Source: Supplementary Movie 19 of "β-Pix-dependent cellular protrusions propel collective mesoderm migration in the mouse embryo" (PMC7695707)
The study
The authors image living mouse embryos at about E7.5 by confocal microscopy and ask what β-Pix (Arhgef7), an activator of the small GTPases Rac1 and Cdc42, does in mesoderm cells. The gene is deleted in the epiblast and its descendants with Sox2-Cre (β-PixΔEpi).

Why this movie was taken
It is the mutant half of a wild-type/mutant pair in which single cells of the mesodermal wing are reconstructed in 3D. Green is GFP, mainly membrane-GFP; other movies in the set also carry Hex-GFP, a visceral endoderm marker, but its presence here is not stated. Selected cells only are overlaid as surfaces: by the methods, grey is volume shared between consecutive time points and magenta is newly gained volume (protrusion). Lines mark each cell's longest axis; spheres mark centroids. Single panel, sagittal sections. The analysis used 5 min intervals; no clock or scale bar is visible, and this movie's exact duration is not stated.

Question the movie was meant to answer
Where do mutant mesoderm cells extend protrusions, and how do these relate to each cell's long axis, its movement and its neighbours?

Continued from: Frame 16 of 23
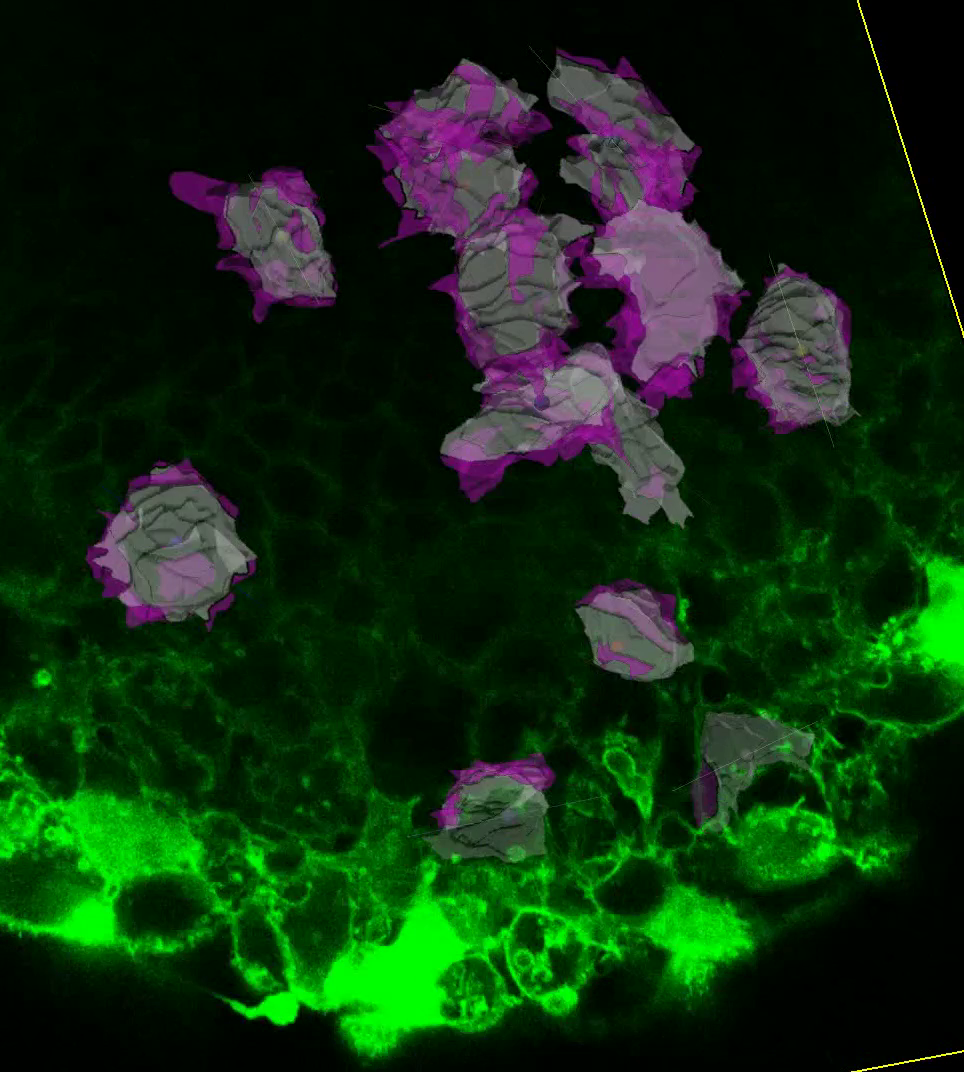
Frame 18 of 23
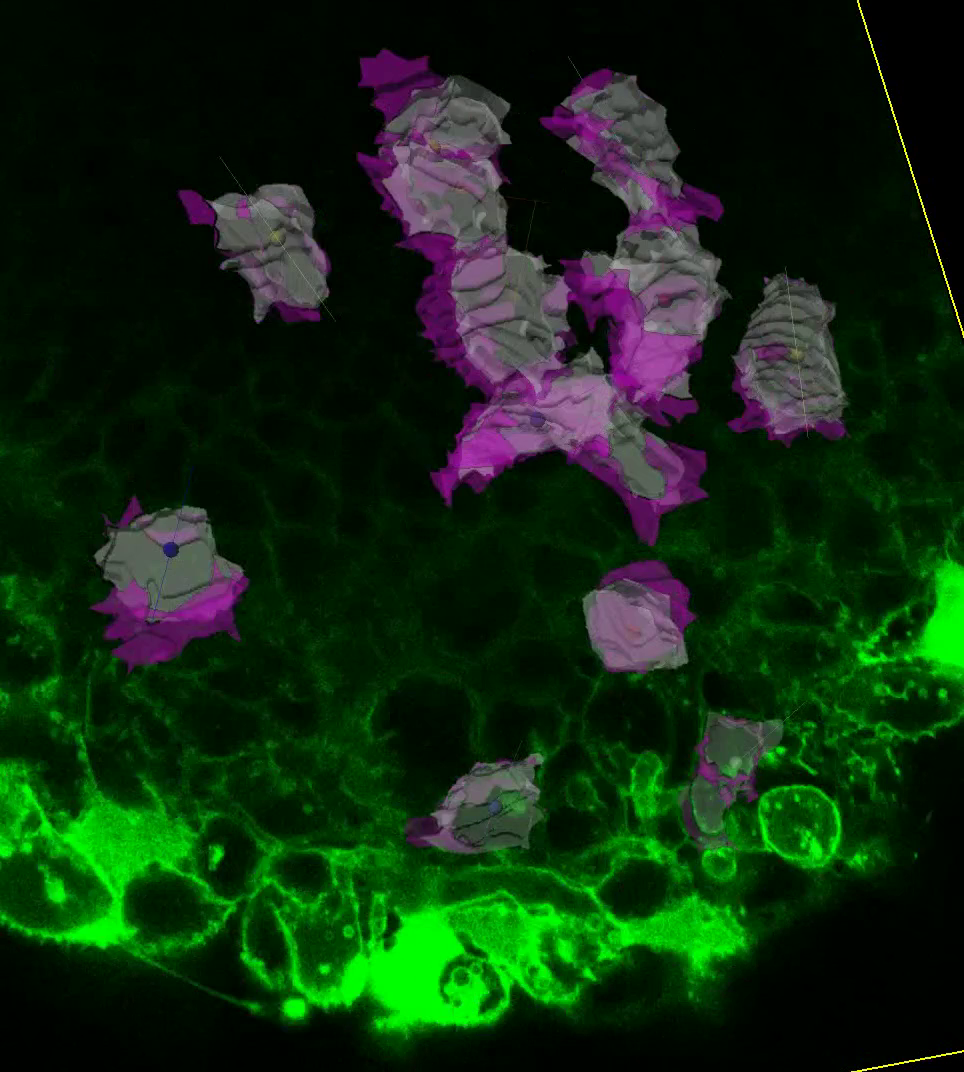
The mutant cells re-extend after the mostly quiet interval before, and several now have a clear dominant front. The rounded isolated cell nearer the visceral endoderm repolarizes, pushing a broad front toward that layer, and its centre advances about 5 µm with it in one interval, so rounding was a pause rather than a loss of motility. The lower cell stays low and flattens against the endoderm side, adding a small point there, while its upper neighbour gains volume on the side away from the visceral endoderm and shifts slightly that way. These two former contacts thus extend in opposite directions.

The cluster is less coherent. The elongated upper-right cell extends toward the lower group and also inward, narrowing the gap to the middle cell, which gains mainly along its opposite flank. In the lower group, diverging arms lengthen, including one that had seemed stabilized. The other isolated cell's finger shortens without drawing its body forward. Individual cells can therefore polarize, but neighbours do not share a direction; weak coordination of Rac1/Cdc42 activity with adhesion is one possible explanation.

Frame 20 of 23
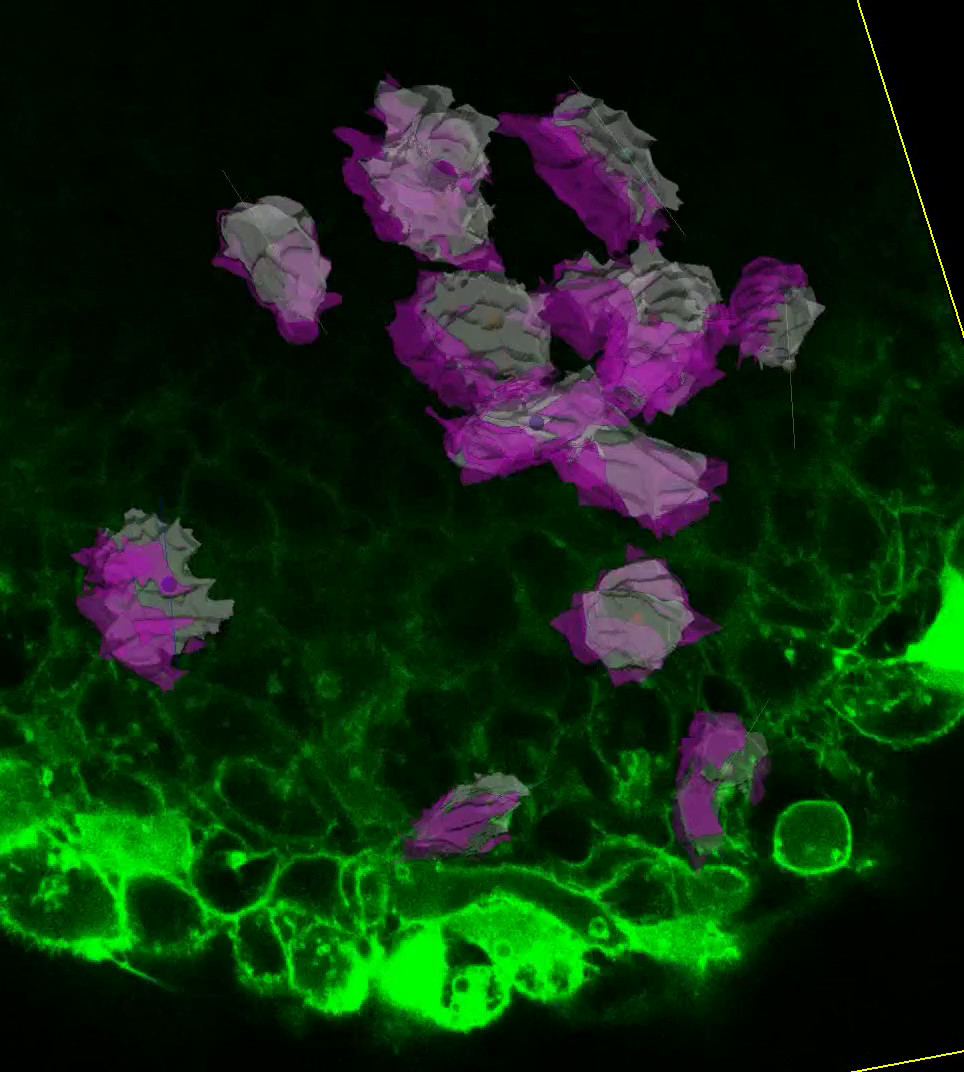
The mutant cells again reach broadly, and the ones that had polarized most clearly show different outcomes. The isolated cell nearer the visceral endoderm has moved toward that layer behind the broad front it had pushed out. It now gains volume mainly along a side, so it advances while turning. The lower cell slides a few micrometres along the visceral endoderm, gaining on its leading side. Its upper neighbour instead replaces its single front with points in several directions and hardly travels, so its polarity was short-lived.

In the cluster, the cell beside the arched one at the top extends a broad sheet along its flank, nearly perpendicular to its long axis. The elongated upper-right cell's inward front now reaches the middle cell, and it touches the rightmost cell again. That neighbour shortens and shifts several micrometres inward and away from the visceral endoderm, releasing the rear that had long stayed in place; its axis marker still lies over the starting position. One lower arm is retained and broadened while the opposite arm loses its tip.

Protrusion can drive travel without β-Pix; what varies is probably how long Rac1/Cdc42 polarity or adhesion holds one front.

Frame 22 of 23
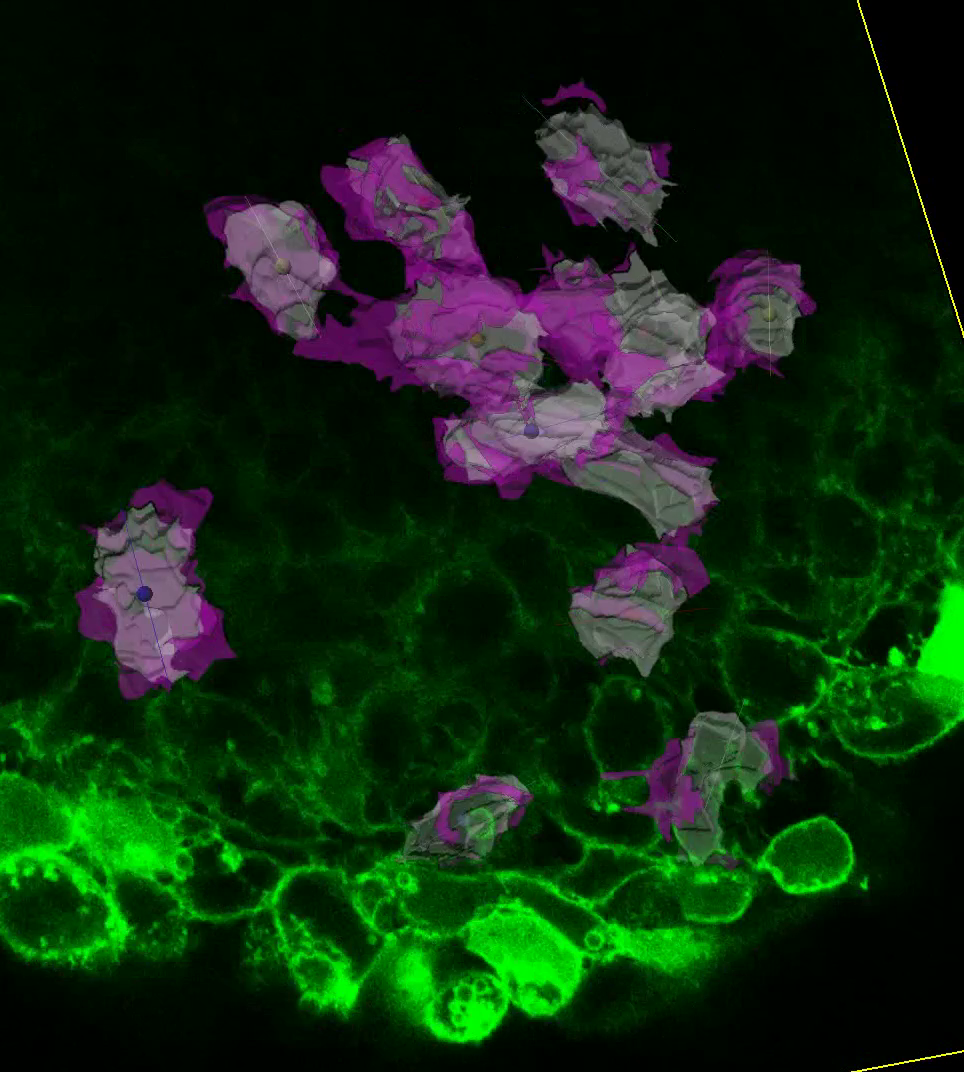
The mutant cells reach toward one another, and some of this new volume carries bodies with it. The middle cluster cell shows it best: it throws a broad arm toward the other isolated cell and meets it in this view, while its centre moves about 5 µm in the same interval. Above it, the arched cell narrows and sends a thin arm down to the middle cell, filling the gap, as the upper cluster cell it overlaps shifts outward toward the same isolated cell. The lower cell's upper neighbour replaces its scattered points with one front away from the visceral endoderm, reaching the lower cluster; the lower cell itself stays against the endoderm side with little new volume.

Other cells travel less. The isolated cell nearer the visceral endoderm stops advancing and elongates with new volume at opposing ends. The cell beside the arched one loses most of its sheet after a small shift that way. The rightmost cell continues inward.

Neighbours evidently remain reachable without β-Pix; whether these contacts stabilize is unknown. Fronts competing for adhesion or Rac1/Cdc42 activity could explain why some cells pause while others move.

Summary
Mesoderm cells cross the space between epiblast and visceral endoderm by extending fronts, anchoring them and pulling in the rear. The β-Pix mutant cells still do each step, but hold a direction unevenly. Many frames are repeats: the file holds 11 distinct five-minute intervals, running from about 5 to 60 min on the clock of Supplementary Movie 15, which shows the same cells. Each centroid marker sits where its cell began the interval, so the body can already have moved beyond it.

From the start, most cells gained volume on several sides. In frames 5–7 (10–20 min) they redirected or withdrew fronts with little travel. From frame 9 (20–25 min) some bodies followed, and at frame 13 (30–35 min) the isolated cell nearer the visceral endoderm had one broad front. Frame 16 (40–45 min) brought withdrawal, frame 18 (45–50 min) re-extension.

Over the hour, the tracked cells moved about 8–28 µm in projection: the elongated upper-right cell farthest, the isolated cell nearer the visceral endoderm about one cell length. The lower cell first approached the visceral endoderm, then slid along it, while its upper neighbour moved away. Much of the tissue shifted several micrometres toward the visceral endoderm, so part of the travel that way is not migration.

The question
Mutant cells extend from ends and flanks, often on several sides. Some protrusions follow the long axis (upper-right cell, frame 9); others lie across it (frames 11, 20). Sometimes the body follows (isolated cell, frames 13, 18–20; middle cell, frame 22); often fronts are withdrawn (frames 5, 15–16). Protrusions reach and overlap neighbours in projection (frames 9, 20, 22), some transiently, and nearby cells travel in different directions. In the wild-type reconstructions the newly gained share of projected cell area is similar, about a third, and net travel is comparable, but most cells head the same general way. Coordination of direction, rather than amount of protrusion, is thus the clearer difference, from one embryo each. Multidirectional extension alone is not a mutant trait: normal mesoderm also searches in several directions before translocating, and colliding cells mostly stay in contact (PMC6450669). Neither Rac1/Cdc42 activity nor adhesion is visible.

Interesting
First, the probable visceral endoderm mixes brightly filled cells with dark spaces outlined by membrane, some about 15 µm wide and holding small rings (frames 1, 9, 18, 22). Spaces this large may be whole cells without cytoplasmic GFP; the rings could be endocytic vesicles, which are very large in later yolk-sac endoderm (PMC11498936). Moderately sure of the structures, unsure of their dynamics, as sections shift. Test with Hex-GFP in a separate channel, dextran uptake and full z-stacks.

Second, one mesodermal-wing cell straddles a bright cell (frame 13) and stays near that layer, while a bright cell there appears round and ring-like (frames 18, 22). The wing cell could be exploring the endoderm or preparing to insert as definitive endoderm; the round cell could be rounding for division or simply cut at another level. Low confidence. Test with Sox17, a chromatin marker and Hex-GFP lineage tracking.

Third, a thin membrane thread ending in a bright bead runs along the embryo's outer surface (frames 11–18) and is not evident in frame 22. It might be a retraction fibre, a cellular process or shed membrane. Fairly sure it is present, unsure of its nature. Test with mosaic membrane labelling and faster imaging in both genotypes.

